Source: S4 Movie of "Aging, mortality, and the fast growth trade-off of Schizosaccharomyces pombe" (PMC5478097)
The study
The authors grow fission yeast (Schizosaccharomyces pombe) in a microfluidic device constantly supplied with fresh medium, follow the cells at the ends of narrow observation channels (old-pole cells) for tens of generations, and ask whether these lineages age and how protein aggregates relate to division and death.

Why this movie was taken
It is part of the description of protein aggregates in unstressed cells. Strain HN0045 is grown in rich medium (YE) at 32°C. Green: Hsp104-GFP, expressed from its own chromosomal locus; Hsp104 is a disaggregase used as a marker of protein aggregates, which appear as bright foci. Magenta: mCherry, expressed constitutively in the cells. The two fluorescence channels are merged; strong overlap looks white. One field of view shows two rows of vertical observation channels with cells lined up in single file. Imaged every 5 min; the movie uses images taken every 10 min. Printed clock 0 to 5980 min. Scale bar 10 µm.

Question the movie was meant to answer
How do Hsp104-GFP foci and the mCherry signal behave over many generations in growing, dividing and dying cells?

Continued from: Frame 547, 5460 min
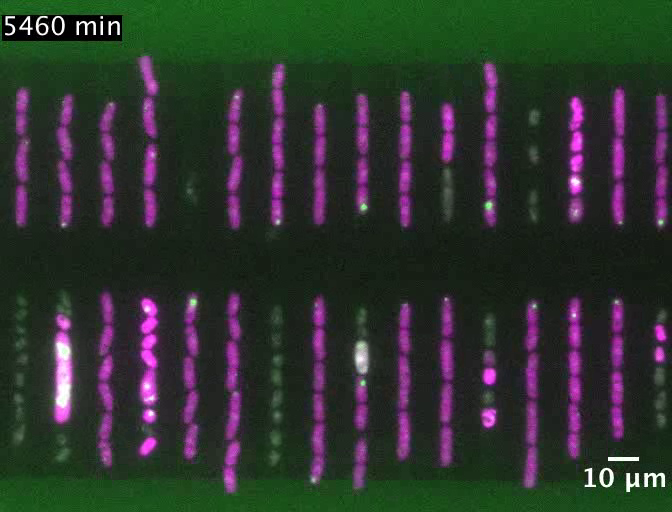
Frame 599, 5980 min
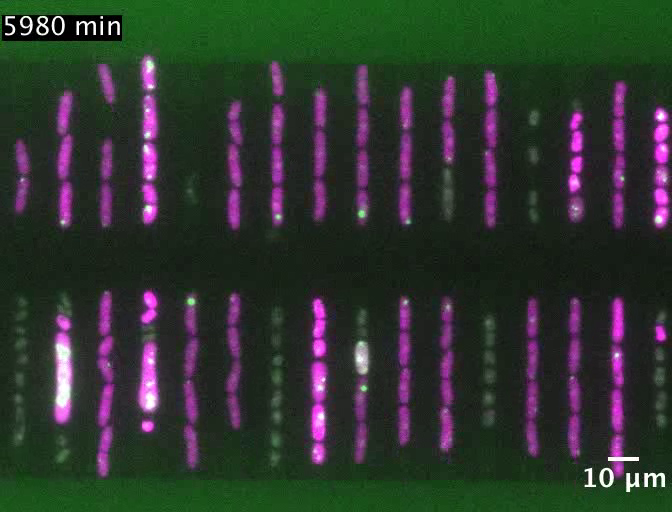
Failure spreads late to three more lineages and perhaps a fourth. In the lower row, one lineage gains foci by 5630 min and brightens by 5720 min; its closed-end cells are short by 5810 min, and the file then lengthens only about 1.1-fold to 5980 min. Another shows slightly raised mCherry near the end, after its focus has drifted out of the old-pole cell, and may be starting. Two upper-row lineages brighten by 5890 min: one long carried a prominent polar focus, while the other had lost its focus earlier and shows a new one only as small foci multiply. Age, inherited defects or shared conditions could contribute.

The seventh lower lineage shows mixed control: after earlier short divisions, two neighbours empty by 5630 min and one relative expands into their space to about 22 µm without a clear septum. The sixth goes extinct. In the second affected upper-row lineage an outer relative empties by 5800 min, while the dim old-pole cell persists.

Meanwhile several prominent polar foci stay in files that grow and shed normally, and three other foci ride outward and leave growing files. Overall, aggregates are retained, lost and re-formed, but predict failure poorly; mCherry and small foci rising together across relatives as growth slows mark it better, though not abrupt deaths.

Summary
Each fission yeast file grows and divides behind a cell that keeps its old pole, pushing relatives into the medium. From 0 to about 1160 min, many old-pole cells gain Hsp104-marked aggregates at their stationary pole, probably because large aggregates diffuse slowly. Retention is leaky: foci drift inward, pass to relatives and leave with shed cells (about 1160–1600 min and repeatedly later), while cleared cells can form new foci. Unaffected files double in roughly two hours throughout, with no slowing by the end.

Two files are abnormal from the start. Of the other 30, about 12 fail, at times scattered from about 1150 to 5900 min: mCherry and foci usually rise across relatives, growth slows, and cells become compact or, in two lineages, one cell elongates. They then lose mCherry one by one, probably as membranes fail, leaving fading remnants. One swollen cell lengthens until about 300 min, stays arrested and dies from about 1880–2040 min; another cell dies abruptly at 2580–2590 min from an ordinary-looking state. Several lineages go extinct by 5980 min, yet most files still divide, several with prominent polar foci.

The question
The movie answers the descriptive question clearly. In growing cells, foci persist at old poles through divisions, move to relatives or re-form, while mCherry stays moderate (1520, 2240 min). In failing lineages, both signals usually rise before mCherry disappears and remnants persist (2240, 3400, 5980 min). Abrupt death at 2580–2590 min lacks that rise, and one growing file shows a transient mCherry rise near 3000 min and recovers.

On ageing and death it is suggestive. About 7 of 12 failures began with a clear focus in the old-pole cell, much as often as healthy old-pole cells carry one (about half the time), so a polar focus is neither necessary, sufficient nor a useful predictor. Growth does not decline with time, and 3, 4 and 5 failures fall in successive thirds of the movie as files at risk drop from 30, near 1% per generation. One field is too small to exclude a modest rise. Larger data from this device show constant division and death rates, 0.5–1.2% deaths per generation, and aggregation accelerating just before death whatever the prior load [PMC5597794].

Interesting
1. Relatives enter the bright state nearly together (about 1190–1350 and 3260–3400 min), while ordinary relatives farther out in the same channel are shed unharmed. In a companion movie of this strain in wider channels (S3), descendants of one cell round up and die among growing neighbours, and in another device most last siblings of dying old-pole cells never divide [PMC5332158]. A defect inherited from a recent ancestor is therefore more likely than poor feeding; its nature is unknown. Sequencing or regrowing recovered relatives, with a stress reporter in each channel, would test it.

2. Growth and division uncouple in opposite directions. Most failing lineages make short cells, but two also produce cells of about 28 µm (3940 min) and 22 µm (5980 min) without clear septa. Cell-cycle checkpoint or septation faults are possible. I am confident of the shapes, not the mechanism; nuclear, septum and DNA-damage markers would test it.

3. Outer relatives in the third affected lineage grow with near-normal mCherry from about 2240 min, beside a persistently bright, aggregate-rich cell that does not visibly grow yet never empties. Damage may be partitioned unequally, letting descendants escape. I am moderately confident of escape, less of its cause. Tracking individual divisions, with photoconverted Hsp104 and mCherry, could distinguish unequal inheritance from dilution by growth.

